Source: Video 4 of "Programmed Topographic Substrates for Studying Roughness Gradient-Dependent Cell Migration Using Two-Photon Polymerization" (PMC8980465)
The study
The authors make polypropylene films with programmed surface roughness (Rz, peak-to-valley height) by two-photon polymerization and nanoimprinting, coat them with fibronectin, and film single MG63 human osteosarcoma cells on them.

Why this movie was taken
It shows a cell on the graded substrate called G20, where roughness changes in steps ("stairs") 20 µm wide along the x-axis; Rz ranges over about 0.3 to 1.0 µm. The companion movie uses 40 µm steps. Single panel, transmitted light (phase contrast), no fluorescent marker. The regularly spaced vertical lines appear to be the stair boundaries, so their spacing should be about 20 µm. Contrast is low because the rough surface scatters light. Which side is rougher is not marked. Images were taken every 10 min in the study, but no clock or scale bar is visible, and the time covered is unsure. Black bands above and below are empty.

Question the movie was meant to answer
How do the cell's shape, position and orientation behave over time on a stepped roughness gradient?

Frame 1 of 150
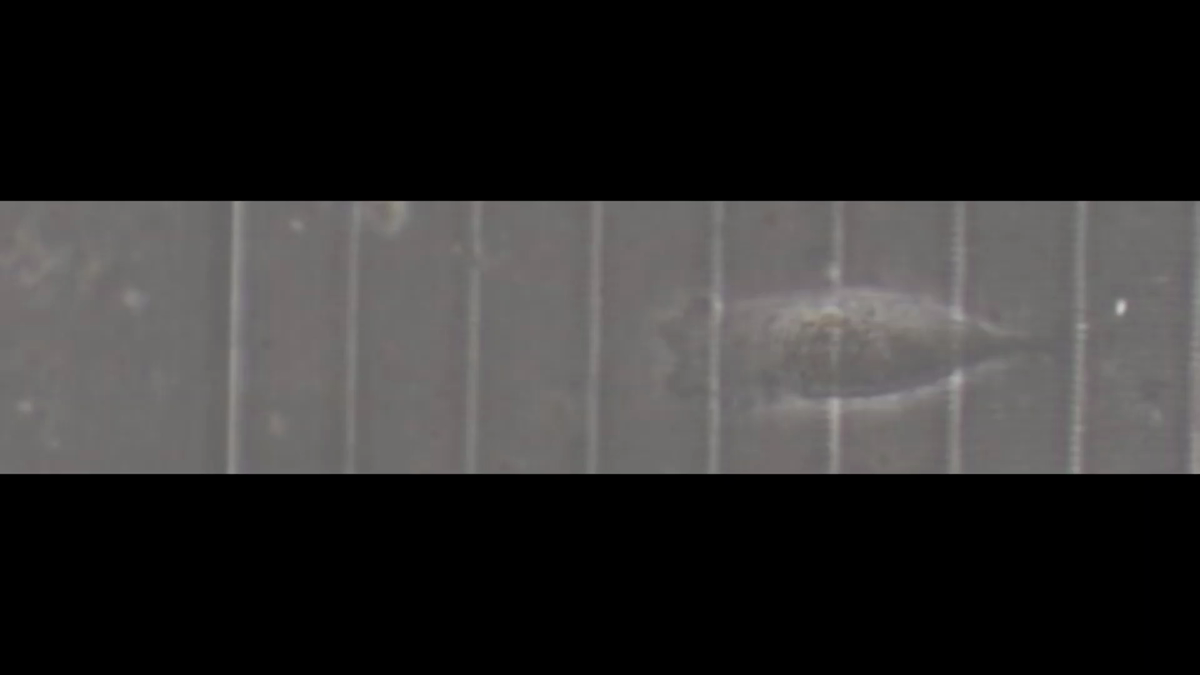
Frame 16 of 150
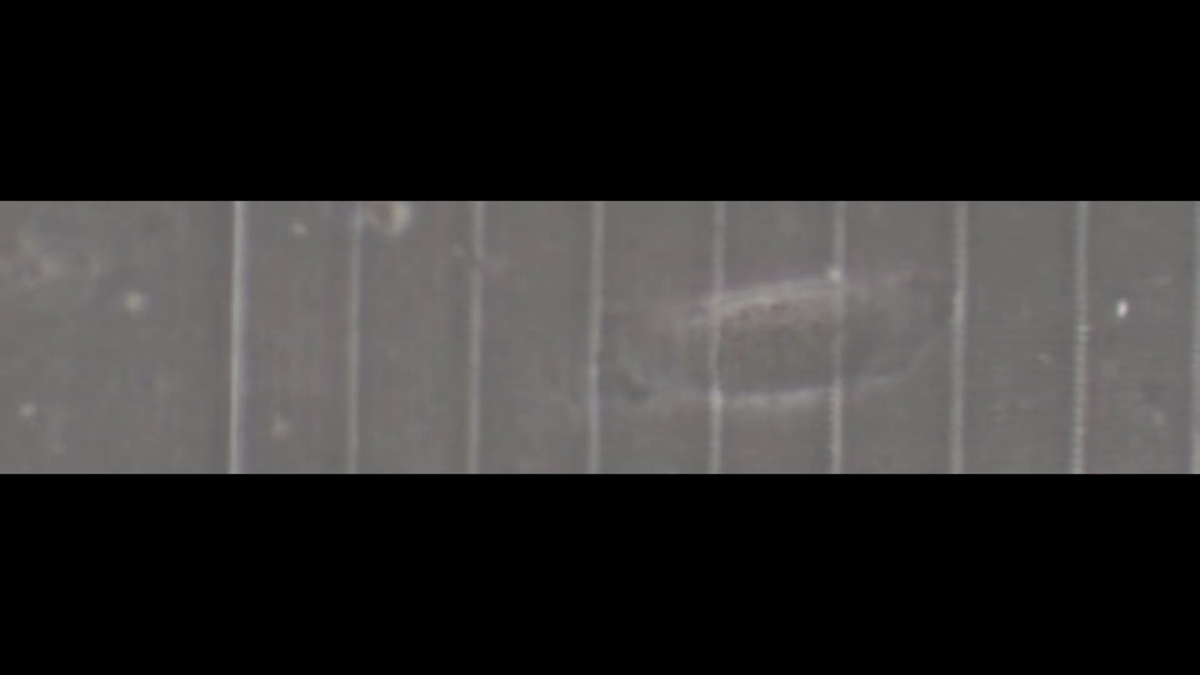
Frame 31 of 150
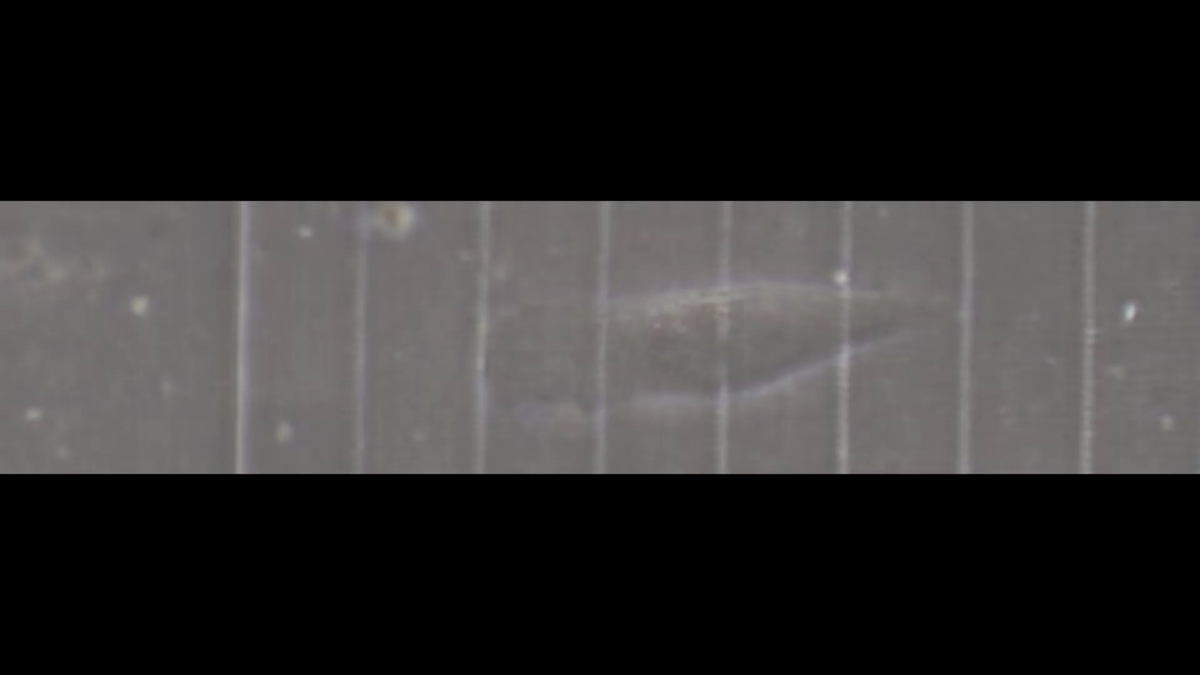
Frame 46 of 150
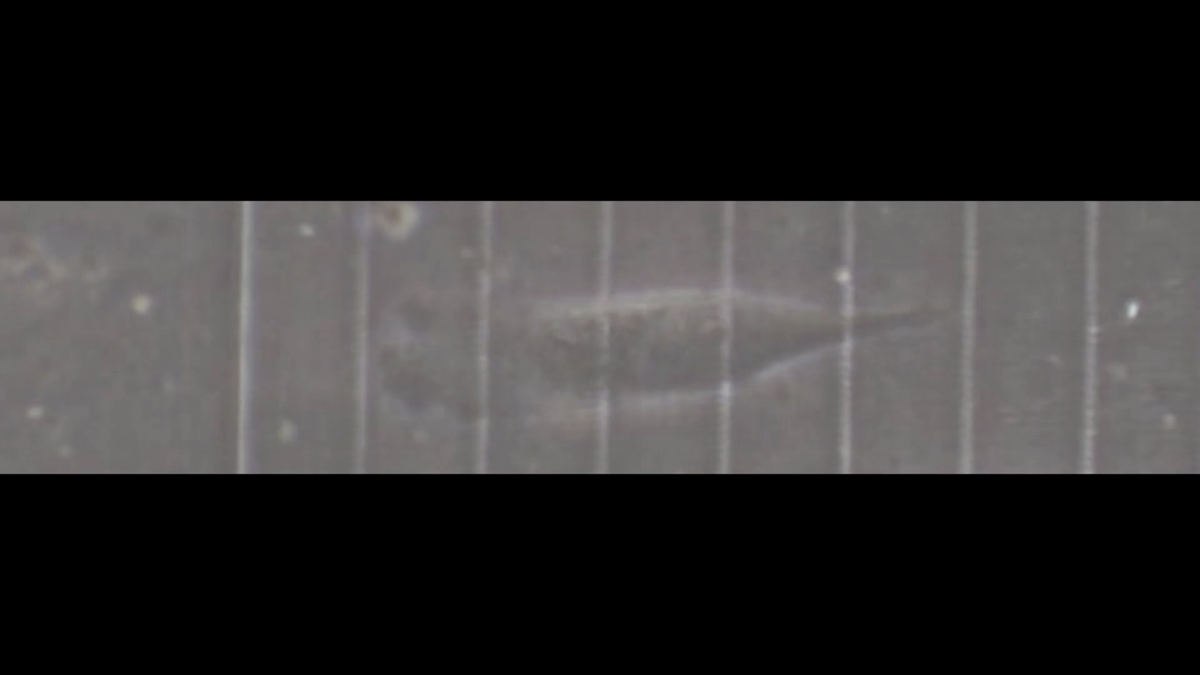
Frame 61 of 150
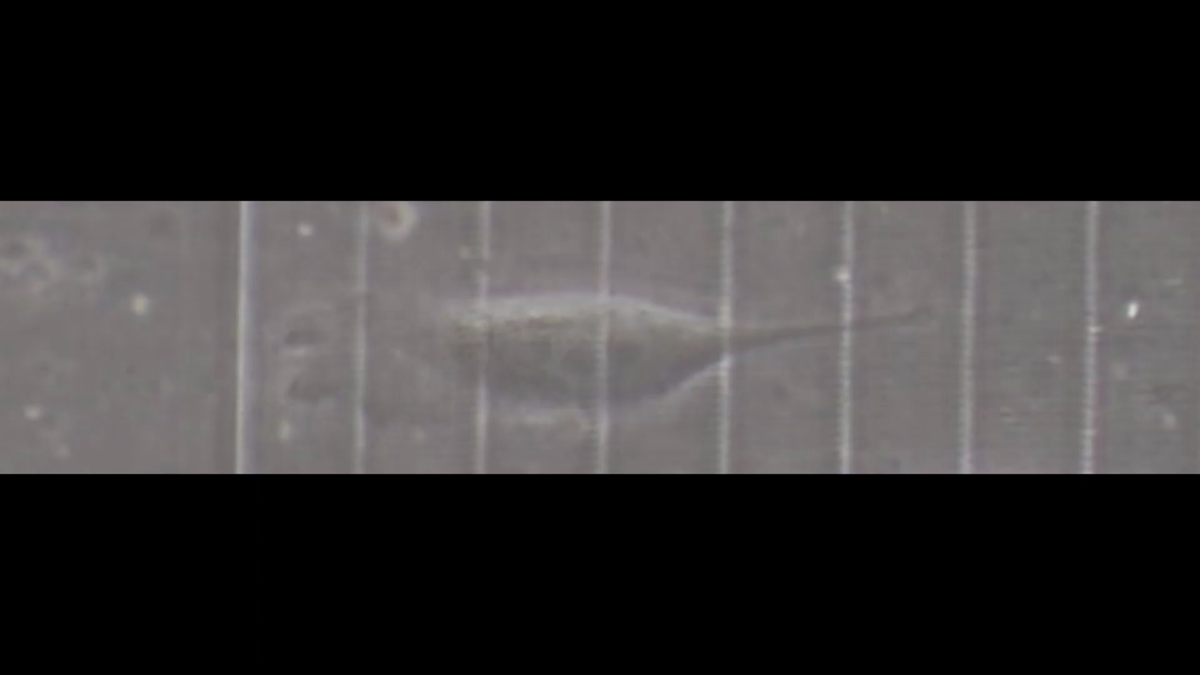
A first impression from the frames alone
The body-tail neck repeatedly sits on a stair boundary, and the next retraction brings the tail tip back to about that boundary. Seen: the thick body narrows into the tail close to a boundary in frames 1, 46, 61, 106 and 136. In all three retractions (1 to 16, 61 to 76, 106 to 121) the rear then ends near the boundary where the neck had been. The tail therefore gives up about one, two and one stairs, although whole-cell length before release was very different (about 66, 105-110 and 90 µm). The notes linked tail tips, but not necks, to boundaries. Established: rear adhesions resist myosin II contraction until they turn over or rupture. Inference: step edges may carry stronger or longer-lived adhesions along the flanks, so the cell pinches there and that site becomes the next rear anchor. Against this, there are only three retractions, necks in successive pictures are not independent, and a bright line crossing the halo may draw the eye to that point. Frame 136 gives a prediction: its neck is again near a boundary, so the next tail should stop there.

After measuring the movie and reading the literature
Cell's neck does not clearly favour stair edges
One bone-cancer cell crossing a stepped rough surface pulls in its tail three times, but measured without using the stair lines its narrowing point is not reliably on a stair edge, and its back end stopping near the old narrowing is what ordinary tail retraction would give.

The tests that would settle this claim cannot be run: there is one G20 cell, three retractions and no adhesion marker. The test that could be run, neck position measured without the stair lines, came out against it, with low power.

A crawling cell commonly stretches until its rear lets go and then shortens (established; modelled in PMC3523968). The first reader added that the place where the body thins into the tail sits on a stair boundary, which then becomes the next rear anchor.

The movie holds ten distinct pictures. Stair lines, about 121 px apart, are fixed landmarks, so positions are given in stairs. Three retractions are seen: the tip goes from 6.80 to 5.98, 5.73 to 3.97 and 3.98 to 3.27. Two of three rests are on a boundary, one for three pictures; the third misses by about 0.3 stair. Uncorrected p for the three is 0.043, or 0.063 with a slightly different reading.

For the neck I used vertical gradients, in which vertical lines drop out. By the full-width hinge, 0 of 3 pre-release necks lie within 2.5 µm of a boundary. Across nine definitions the count is 0 in six, 1 in two and 2 in one. Over all tailed pictures the mean distance is 0.28 stair; chance is 0.25. Planted synthetic necks were recovered within 3 px, but the real taper is gradual. With a true error of 0.2 stair, four episodes would reveal a lock only 35% of the time, so a lock is not shown but not excluded.

The rear stops within 0.3 stair of the old neck in 3 of 3 retractions by four definitions, but in 0 of 3 by two. Where it holds it is close to built in (inference): once a thin tail is taken in, the end of the thick body is the rear. One cell on an unstepped rough film also made a tail and lost it, though it turned. The single 40 µm-step cell, judged by eye, shows no comparable neck, and its rear is seen inside a stair.

The paper tracks nuclei and orientation and mentions only long tails towards rougher stairs. Figure 6 plots angles only. The one stained G20 cell shows no visible adhesion stripes, which is weak evidence.

Verdict: retractions real; neck locking not established; adhesion mechanism untested. Picture 10 is the last, so its prediction cannot be checked. A faint hint about tail tips remains.

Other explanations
1) Step edges pinch the cell at the neck and make the next rear anchor (first reader). For: two of three post-release tips on a boundary; half-width positions p about 0.05. Against: 0 of 3 pre-release necks within 2.5 µm in six of nine definitions; third tip 0.27-0.31 off; the one stained G20 cell (Figure 5N) shows no visible adhesion stripes, at low resolution. Mechanism untested. About 8%.
2) Boundaries bias where the tail TIP rests, not the neck. For: tips at 5.98 and 3.97-3.98, p 0.043-0.063. Against: one cell, two sites, the tip slid from 5.98 to 5.73, other tips 0.20-0.27 off, and all six positions give p=0.084. About 15%.
3) Eye drawn to a bright line crossing the halo, or the line hiding the true tip. For: ridge contrast is negative at the line in picture 2, and in picture 1 the taper runs on past the 957 line to about 1000. Probably contributes to the reading. About 7% as the main account.
4) Measurement too coarse to tell: about 5% as the whole story.

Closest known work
Nearest opened: PMC3523968 (passages), a model in which the rear stays attached while the front advances, stress passes a critical value, the rear detaches and moves forward, and the cycle repeats. Same stretch-and-release cycle; differs in being theoretical and without steps. What would be left as new is only a link between neck or tip and roughness boundaries, which is not established here.
PMC8980465 (source, opened): same movie; tails mentioned, no neck or boundary analysis.
PMC13413221 (passages): MC3T3-E1 cells on sloped steps; trailing regions retract rapidly when going down. Differs in large sloped steps with TiOx patterns and no neck measurement.
PMC7463699 (abstract opening only): FAK and stabilisation of the fibroblast rear; background.
No paper on a neck locking to roughness boundaries appeared in seven searches.

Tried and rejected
Nine neck definitions: they disagree and only half-width leans to boundaries. Automatic outer-edge tracing fails on dust beside the tail in pictures 4 and 5 and on the blunt rear of picture 2, so those parts were cut; some fits failed. Line-removed images smear columns at boundaries and were used only to read tips by eye. Tests the claim needs and that cannot be run here: many G20 cells, a matched neck measurement on unstepped films, and labelled adhesions in live cells. Figure 5N is too small and a single cell. My earlier wording that the rear stops near the neck in 3 of 3 without qualification was dropped: it depends on definition.

